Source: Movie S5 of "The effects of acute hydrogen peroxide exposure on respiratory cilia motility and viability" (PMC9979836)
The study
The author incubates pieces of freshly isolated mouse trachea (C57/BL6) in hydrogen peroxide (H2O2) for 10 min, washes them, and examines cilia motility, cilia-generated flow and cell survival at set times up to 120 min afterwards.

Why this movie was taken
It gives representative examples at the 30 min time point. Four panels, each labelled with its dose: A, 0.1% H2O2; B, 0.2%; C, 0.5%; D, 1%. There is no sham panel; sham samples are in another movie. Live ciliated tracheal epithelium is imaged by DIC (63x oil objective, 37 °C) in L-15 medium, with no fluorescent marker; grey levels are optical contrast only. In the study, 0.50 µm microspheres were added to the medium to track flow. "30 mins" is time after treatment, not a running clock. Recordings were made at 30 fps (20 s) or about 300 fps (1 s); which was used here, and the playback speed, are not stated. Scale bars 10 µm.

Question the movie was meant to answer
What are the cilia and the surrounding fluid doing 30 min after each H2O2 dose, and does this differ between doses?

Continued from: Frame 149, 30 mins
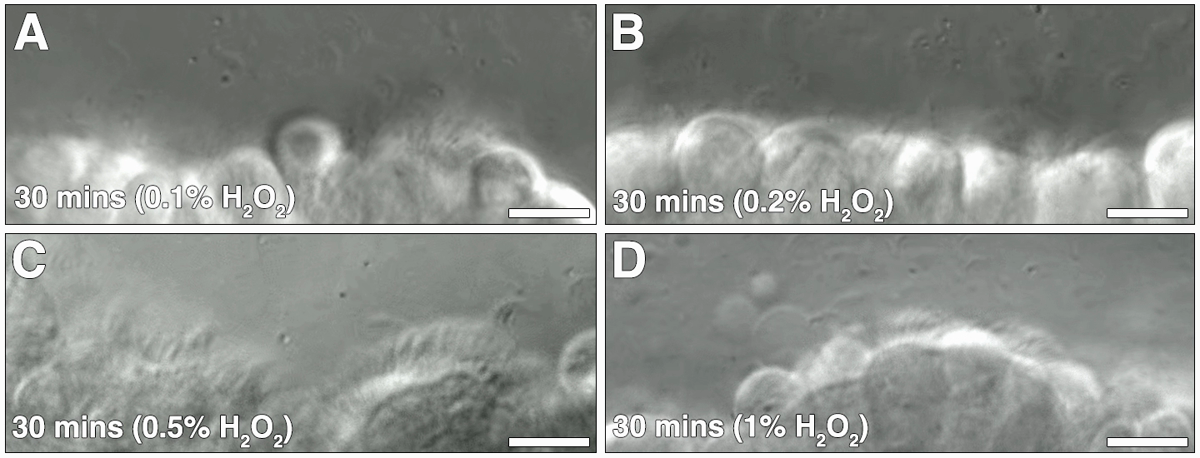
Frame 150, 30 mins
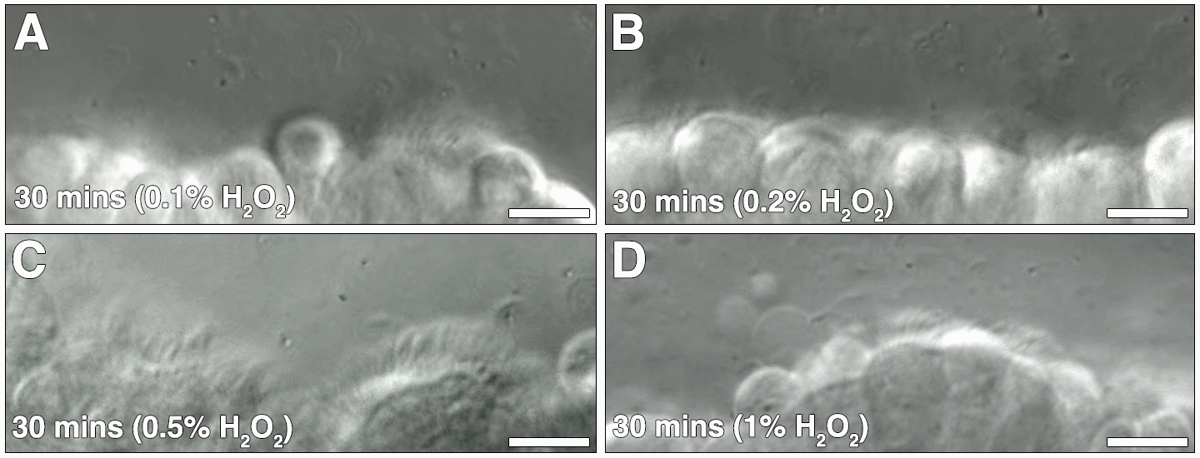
At 0.2% H2O2, dynein carries the cilia of the right-hand multiciliated cell through another bend. The hazy, fairly upright tuft beside the gap drops within one frame into a lower fringe leaning over its own apical surface, while the cell bodies stay fixed. So large a change from one frame to the next means that the camera probably catches each beat only once or twice, so the postures cannot be joined into a stroke. The trackable particles above shift by less than about 0.5 µm. A single frame is too short to show flow, so this does not suggest that pumping has paused.

At 1%, one particle shifts about 0.7 µm and its neighbour scarcely moves above cilia that keep their posture. At 0.5%, the two particles between the cell groups and the standing cilia are essentially unchanged. Both still fit stalled motors on retained axonemes. At 0.1%, the fringe and nearby particles change only slightly, adding no evidence for or against beating.

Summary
Multiciliated tracheal cells clear the airway because axonemal dynein uses ATP to bend their cilia, and coordinated bending pushes fluid along the surface. All four panels show tissue 30 min after H2O2, and no frame rate is given, so distances are per frame. At 0.2%, cilia on the right-hand cell and on several domed cells to its left changed posture from frame to frame throughout, above stationary cell bodies. Particles over them moved steadily in one direction, averaging about 0.13 µm per frame. At 0.1%, the outer fringe flickered more subtly, and particles advanced along the tissue by about 0.10 µm per frame, also throughout; one clump covered about 4 µm in 17 frames. At 0.5% and 1%, cilia stood without a clear stroke from start to end, and particles wandered with no net direction. High doses therefore probably left motors stalled on standing cilia. Oxidised axonemal proteins, lost ATP or cell death could each explain this.

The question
The movie answers most of it. At 0.1% and 0.2%, cilia move and fluid flows; about nine in ten of the particle tracks run the same way. At 0.5% and 1%, cilia are retained but still. Particles there spread over ten frames about as far as in the study's tissue-free Brownian movie, so there is no detectable flow. The visible difference lies between 0.2% and 0.5%. Flow at the two lower doses is not clearly normal: particles in the study's 30 min sham panel move about 1 µm per frame, several times farther if the recording rates match. Beat frequency cannot be read. Mouse tracheal cilia normally beat near 20 Hz (PMC12566158), and successive frames here look as unlike as distant ones, so the recording was probably the 30 fps type. Viability is not reported, and one example per dose cannot establish a threshold.

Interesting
First, cilia at 0.5% and 1% stay standing while apparently immotile. The axoneme may outlast its motor activity or fuel. I am confident of the appearance, not the cause. In the study's 120 min movie, cilia at 0.5% move again with little directed flow, while those at 1% remain still. That is different tissue, but it suggests that a stall at 0.5% need not mean death. Measuring ATP, then adding ATP to demembranated cilia, which reactivates isolated mouse tracheal cilia (PMC11312401), would separate energy loss from motor damage.

Second, the movement at 0.1% and 0.2% may be a recovery. In the study's movie taken directly after exposure, cilia stand still and particles show no net flow at any dose. Confidence is moderate, because each movie shows different tissue. Following the same cells from 0 to 30 min would test it, and would show whether weak flow reflects slow beating, few active cells or poor coordination.

Third, pale rounded bodies beside the 1% tissue keep nearly the same positions throughout. They may be tethered membrane blebs, and the absence of flow would help them stay. I am moderately sure they persist but unsure what they are, since club cells or dissection damage can look similar, and a rounded profile also occurs at 0.1%. Membrane and viability dyes, a club-cell marker and sham controls would distinguish these.

